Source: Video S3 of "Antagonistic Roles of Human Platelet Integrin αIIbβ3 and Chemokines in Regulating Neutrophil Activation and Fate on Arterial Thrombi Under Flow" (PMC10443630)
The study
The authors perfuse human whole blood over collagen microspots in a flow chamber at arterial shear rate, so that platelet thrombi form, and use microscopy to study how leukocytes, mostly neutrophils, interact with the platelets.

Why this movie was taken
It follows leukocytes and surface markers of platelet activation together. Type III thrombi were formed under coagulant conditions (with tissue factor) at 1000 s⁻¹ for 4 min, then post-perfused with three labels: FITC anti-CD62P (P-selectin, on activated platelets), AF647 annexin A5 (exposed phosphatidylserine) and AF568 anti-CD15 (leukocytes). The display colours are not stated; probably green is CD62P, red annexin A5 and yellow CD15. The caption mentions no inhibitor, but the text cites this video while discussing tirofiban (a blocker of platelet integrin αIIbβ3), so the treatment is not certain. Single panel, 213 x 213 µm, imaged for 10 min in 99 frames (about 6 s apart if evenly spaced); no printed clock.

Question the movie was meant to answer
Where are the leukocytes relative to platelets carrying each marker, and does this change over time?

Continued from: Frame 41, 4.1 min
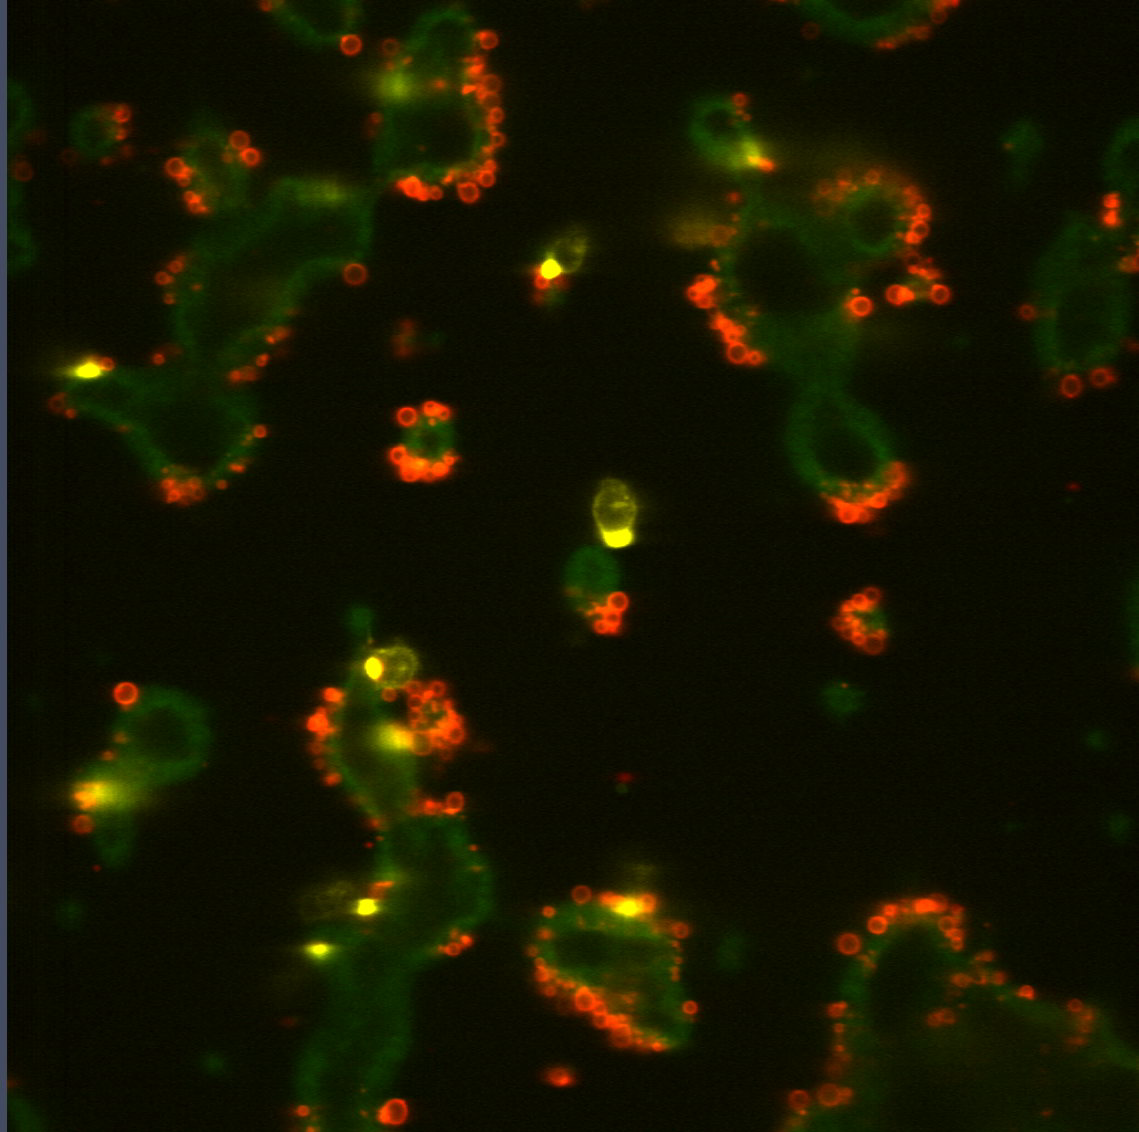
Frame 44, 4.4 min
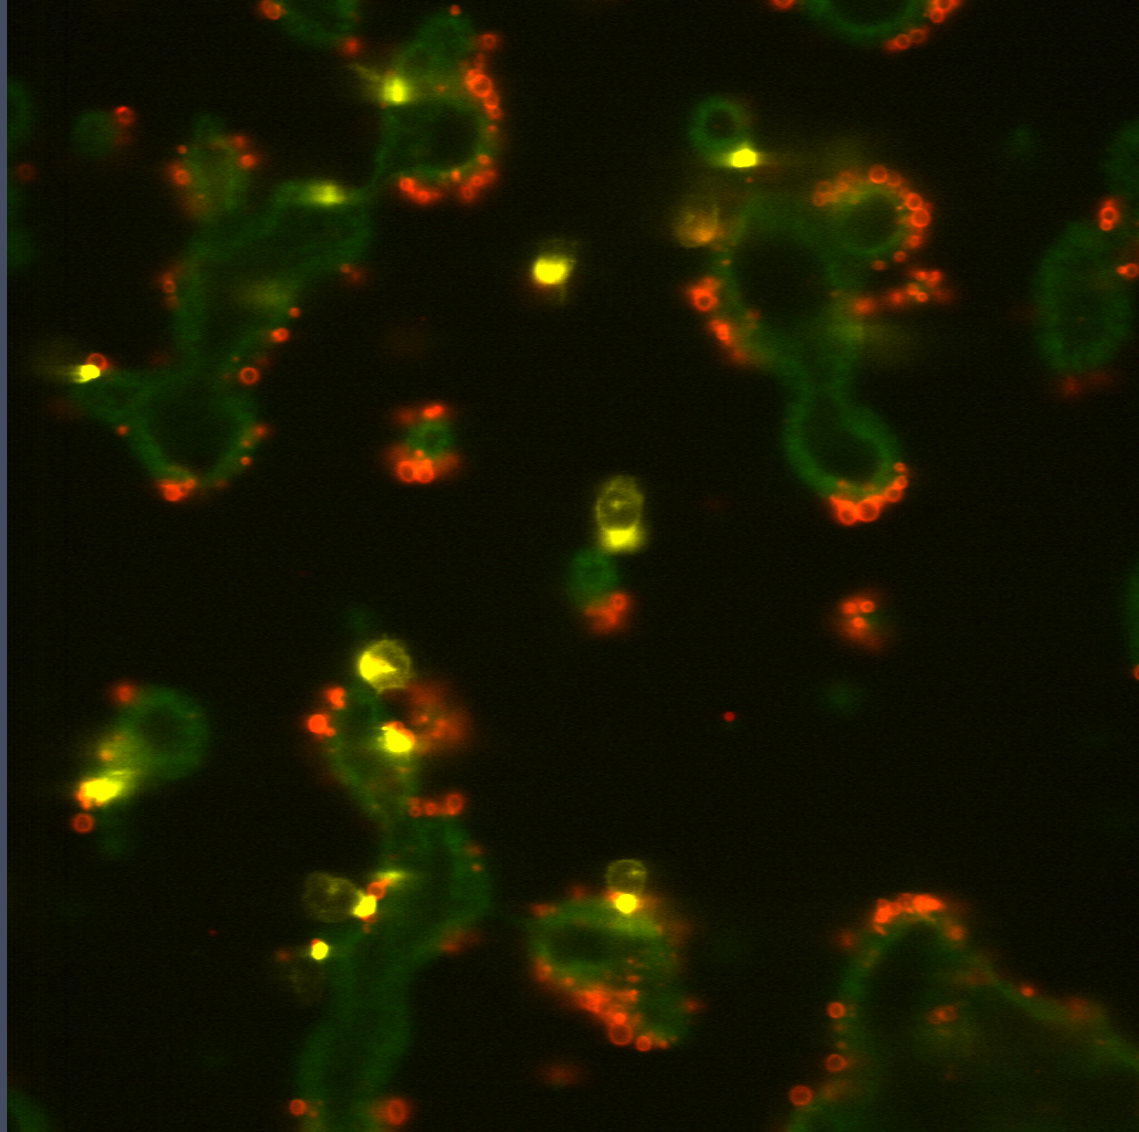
The leukocytes keep their platelet partners, and the polarized layout now proves common among them. The focal plane has shifted, sharpening several cell bodies while many annexin A5 rings blur, so the weaker annexin A5 signal is not evidence of lost phosphatidylserine. On the lower central thrombus and along the narrow thrombus's flank, leukocytes show a dense CD15 cap at the platelet margin and a rounded, weakly labelled body projecting outward. This supports attachment through a uropod-like pole, with P-selectin and annexin A5-positive platelets both close to some caps.

Two shape changes probably exceed the focus effect. The leukocyte at the tip of the narrow thrombus passes from rounded to angular, contracts and rounds again, while its compact cap broadens into a wedge; continued actomyosin remodelling would do this without net crawling. The isolated cell's body shortens toward its cap while other bodies sharpen, suggesting retraction, although it may lie at a different height.

Further CD15 caps sharpen over the upper thrombi, where a CD15 haze was present from the first frame, so these leukocytes probably already sat higher on the platelets rather than arriving now.

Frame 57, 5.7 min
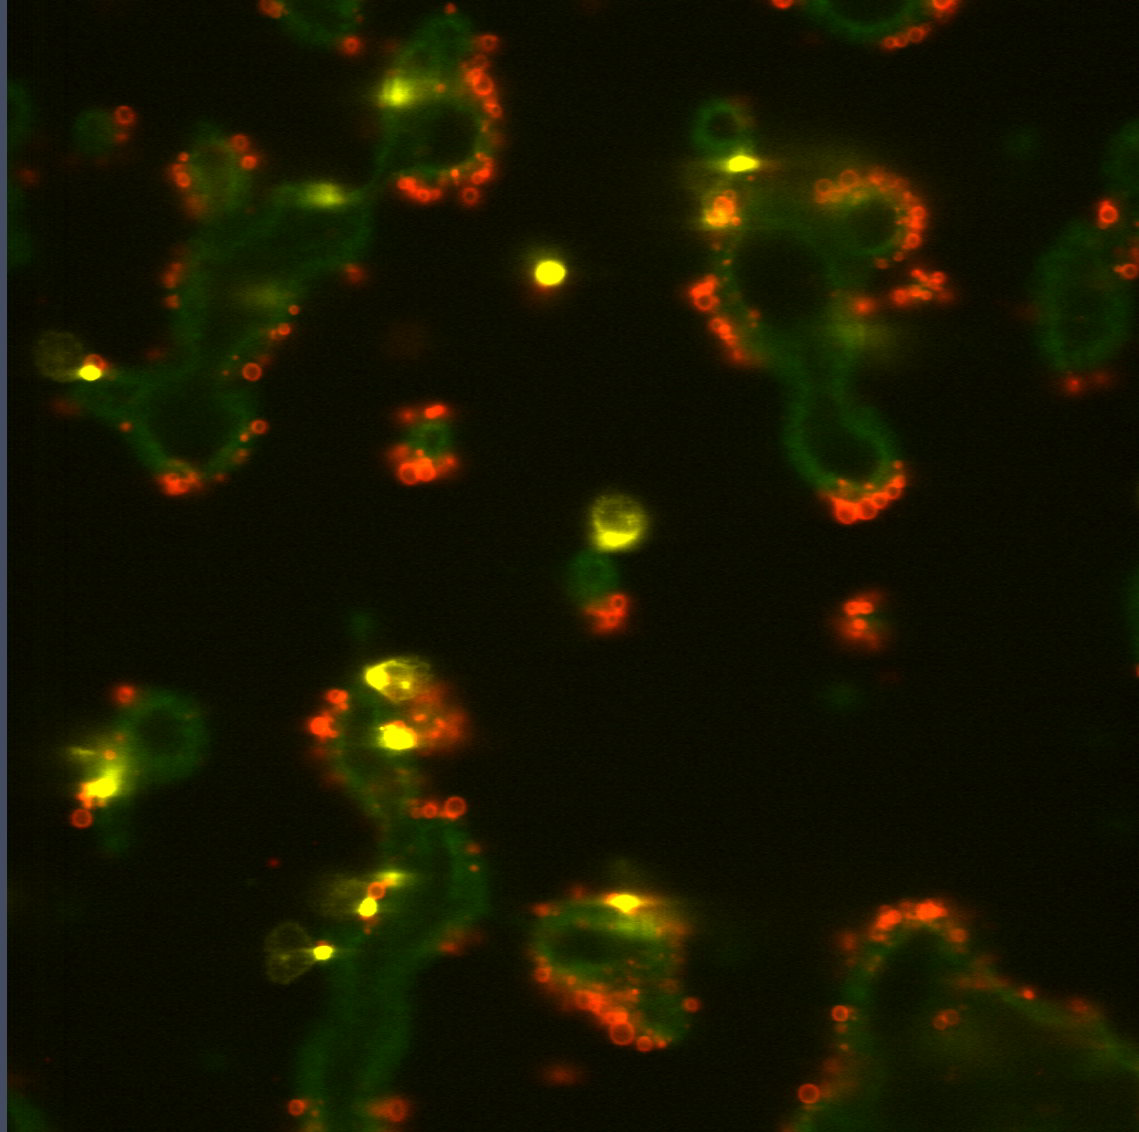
The leukocytes keep their CD15-rich rears anchored while their bodies swing, stretch and shorten. On the small aggregate, the cap stays at the P-selectin-bearing edge as the body shortens, leans to one side, swings to the other, then rounds up as CD15 spreads around its base. The isolated cell pushes a tapering protrusion about 8–10 µm from a nearly fixed cap by 5.3 min; it thins, and only the cap is visible by 5.7 min. Retraction, or the body lifting out of focus, could explain that. Since some bodies appear while others vanish, whole-field refocusing is insufficient; bodies probably also pivot in height on their anchors.

The leukocyte at the narrow thrombus's tip makes net progress: its cap shifts 2–3 µm and its body elongates onto the annexin A5 cluster, renewing that contact. On the large right-hand thrombus, a CD15-positive patch with annexin A5 draws in about 4 µm and sharpens, perhaps a leukocyte pulling procoagulant platelets.

With focus now steady, several thrombus tips still draw in by about 1 µm, so platelet compaction is real and continuing. Annexin A5-positive area also grows by about a tenth, which supports ongoing phosphatidylserine exposure or label uptake.

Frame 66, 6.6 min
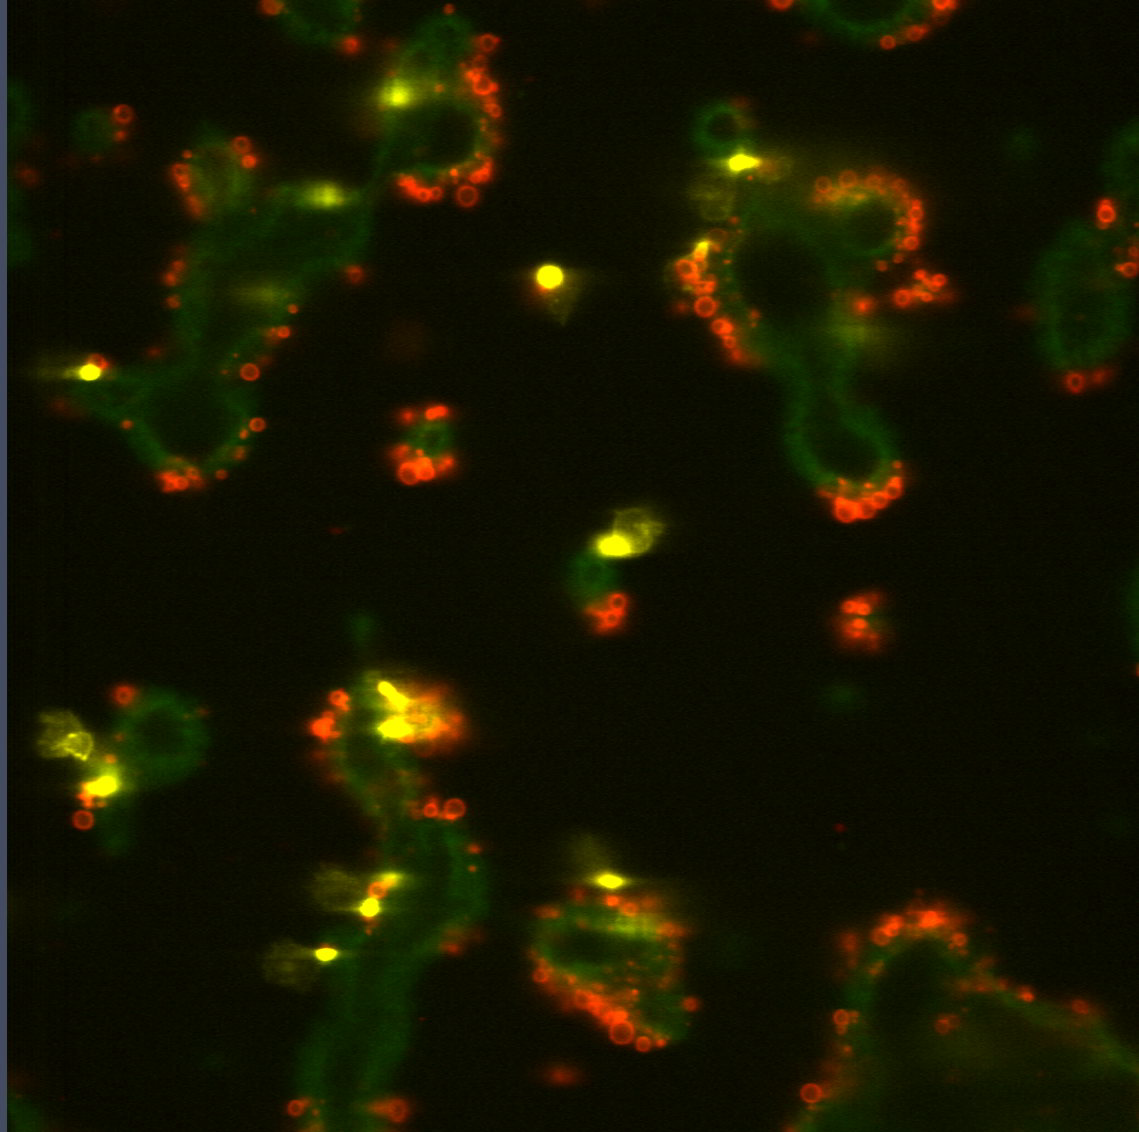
The leukocytes keep searching around their CD15-rich anchors, and some anchors now move. The isolated cell's body, lost from view at 5.7 min, reappears on one side of its nearly fixed cap by 6.0 min, shrinks, then points a new way by 6.6 min, favouring repeated protrusion and pivoting over lasting retraction. On the small aggregate, the leukocyte stretches, then swings sideways with a ruffled front while its cap stays against P-selectin-bearing platelets.

Elsewhere caps relocate. On the lower central thrombus, one moves about 5 µm outward behind an extended body, exposing annexin A5-positive platelets at the margin, so the leukocyte is probably crawling partly off. The cell at the narrow thrombus's tip advances about 3 µm and overlaps the annexin A5 cluster and its decorated neighbour. On the large right-hand thrombus, the CD15 patch travels about 7 µm along the flank to a procoagulant cluster, apparently with annexin A5-positive platelets. This strengthens the idea that leukocytes can drag these platelets, though shared movement does not prove pulling. The thrombus itself moves far less: its P-selectin-bearing margin shifts by less than half a micrometre, so compaction does not carry the cell.

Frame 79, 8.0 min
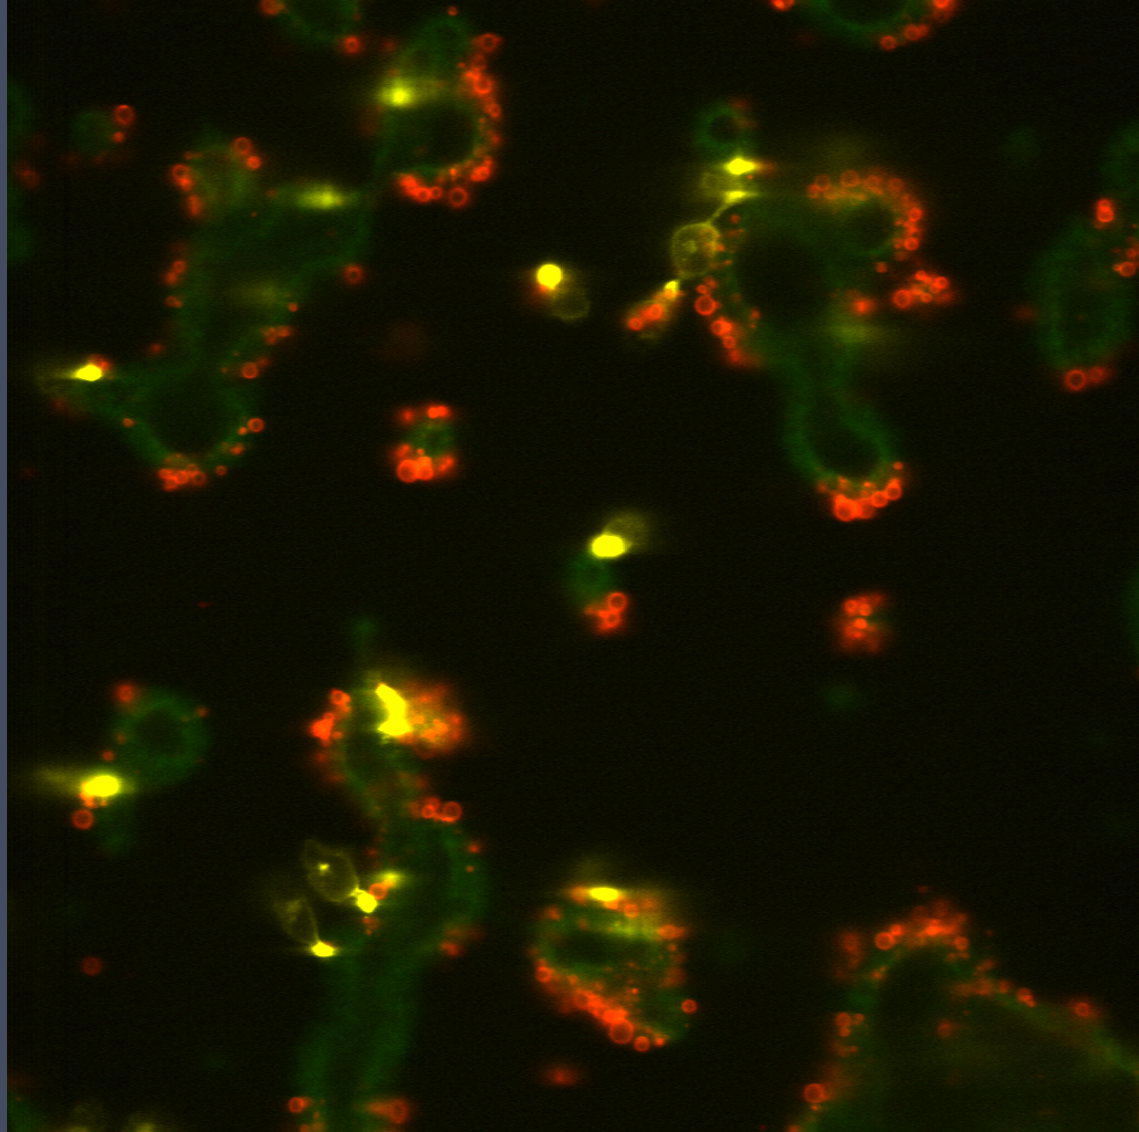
Two leukocytes on the large right-hand thrombus break from the anchored pattern. The one carrying annexin A5-positive platelets gathers another: by 6.8 min a procoagulant platelet has come loose outside the margin, and by 7.1 min it has merged with the cargo. The cell then swings outward and by 8.0 min lies beyond the margin, having taken the cluster about 10–12 µm, with its CD15-rich end trailing toward the thrombus. A faint body around these platelets makes active transport the likeliest reading, stronger than at 6.6 min.

Above it, two overlapping cells become distinguishable. One keeps its cap in place; the other's body crawls about 13 µm along the thrombus between 7.3 and 8.0 min, toward the vacated margin, drawing out a CD15-positive strand to a bright rear patch. This membrane tether shows directly how a rear can stay attached while the body moves away. Leukocytes on the narrow thrombus's flank form similar necks.

The lower central cap moves back about 3 µm, so its departure was only an excursion. Other caps mostly hold while bodies pivot. The P-selectin arrangement persists, dimmer, as some thrombus tips keep drawing in.

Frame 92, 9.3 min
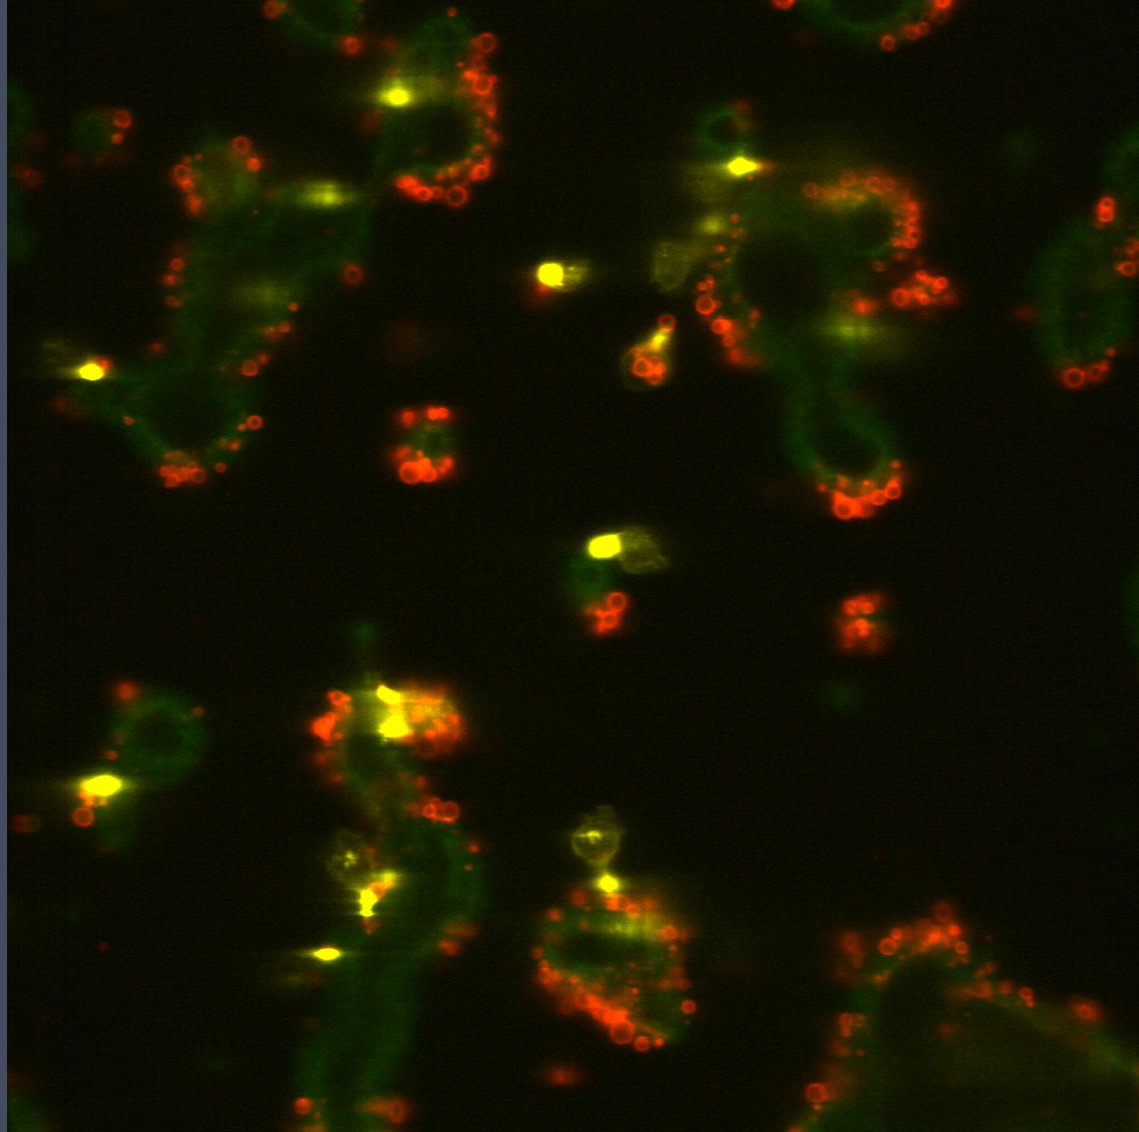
The leukocyte carrying annexin A5-positive platelets moves farther from the large right-hand thrombus, now crossing surface without visible platelet label. Its CD15-rich rear travels about 10 µm, and by 8.3 min a thin strand links it to procoagulant platelets at the margin. By 8.5 min one of these has left the margin, and a fine annexin A5-positive tail stretches from it back toward the thrombus. The tail fades by about 8.8 min, the platelet rounds into a ring, and it follows the rear by 7–8 µm in all by 9.3 min while the strand shortens. The leukocyte has probably plucked off and towed a weakly held platelet; its stretching and then rounding is the strongest evidence yet for pulling.

Its neighbour completes a crawling step: the tether shortens by 8.6 min, then the rear patch detaches and moves about 6 µm toward the body, mostly between 8.8 and 9.2 min. The anchor was thus releasable, probably through myosin-driven tail retraction.

On the lower central thrombus, a rounded body appears at 9.1–9.3 min, joined by a neck to a compact cap among annexin A5-positive platelets; protrusion or entry into focus could explain it. Other bodies swing around fixed caps.

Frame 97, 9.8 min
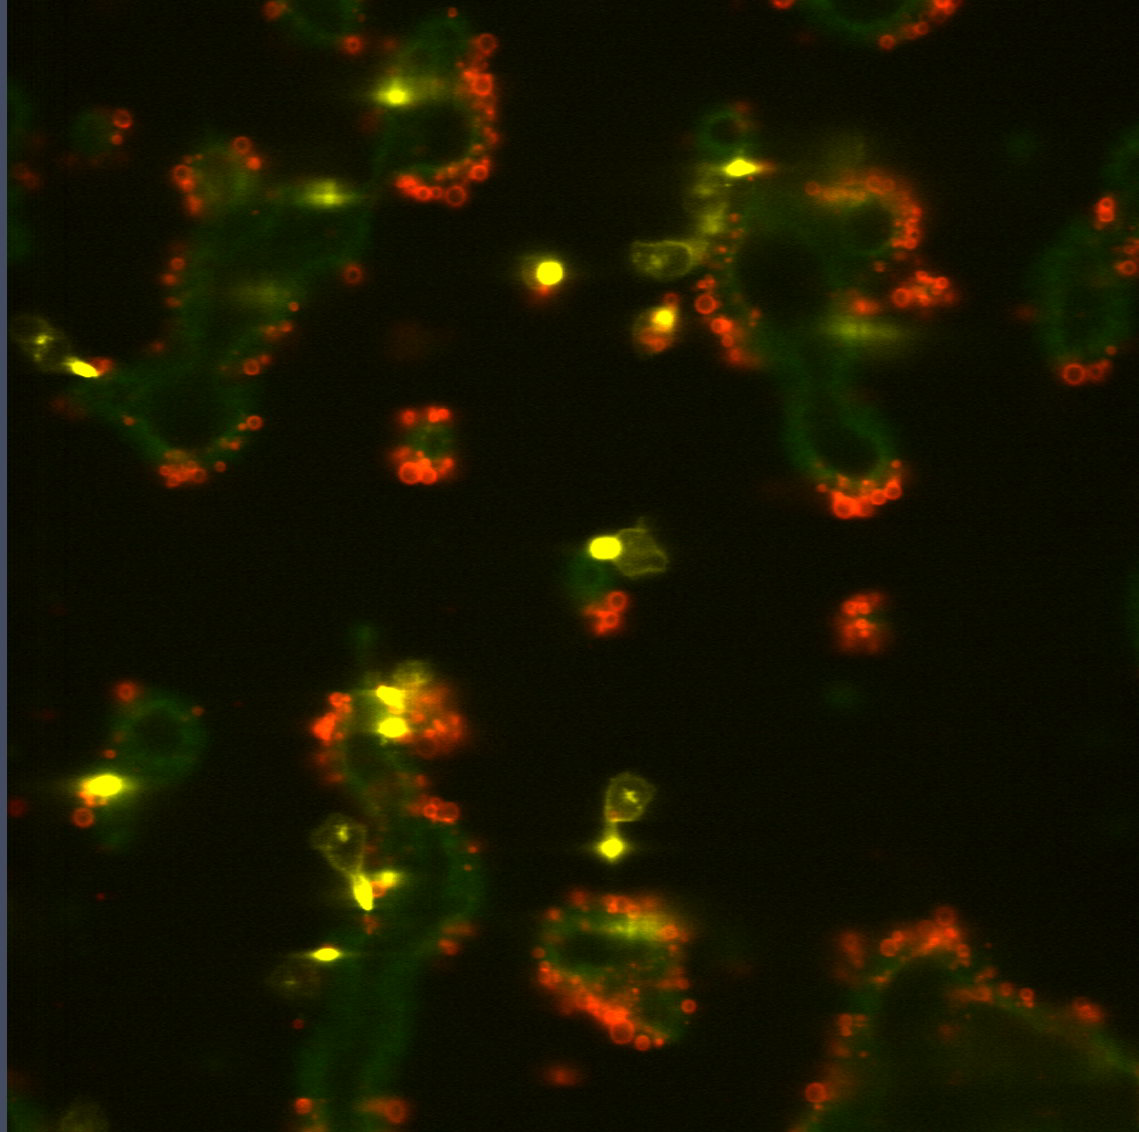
The leukocyte on the lower central thrombus now crawls off it. Its rounded body leads by about 10 µm while the CD15-rich cap follows about 7 µm at a fairly steady pace, close to ordinary neutrophil crawling speed, and ends 8–9 µm beyond the annexin A5-positive margin. The neck persists, so front and rear move as one cell. The uropod-like contact was therefore releasable, and the body that appeared at 9.1–9.3 min belonged to a departing cell. A small annexin A5-positive spot at the base of its body travels with it throughout, so it probably carries a procoagulant platelet or fragment, attached or engulfed. No platelet ring trails behind the cap, although an unlabelled membrane tether could remain.

The leukocyte carrying procoagulant platelets contracts and shifts about 4–5 µm back toward the large thrombus, keeping its cargo, so its outward path is not sustained. Its neighbour extends a well-outlined body outward. Elsewhere bodies reshape around fixed caps.

P-selectin and annexin A5 regions keep their relative layout. Most leukocytes finish beside platelets, some touching both populations, so proximity alone does not establish which ligand holds them.

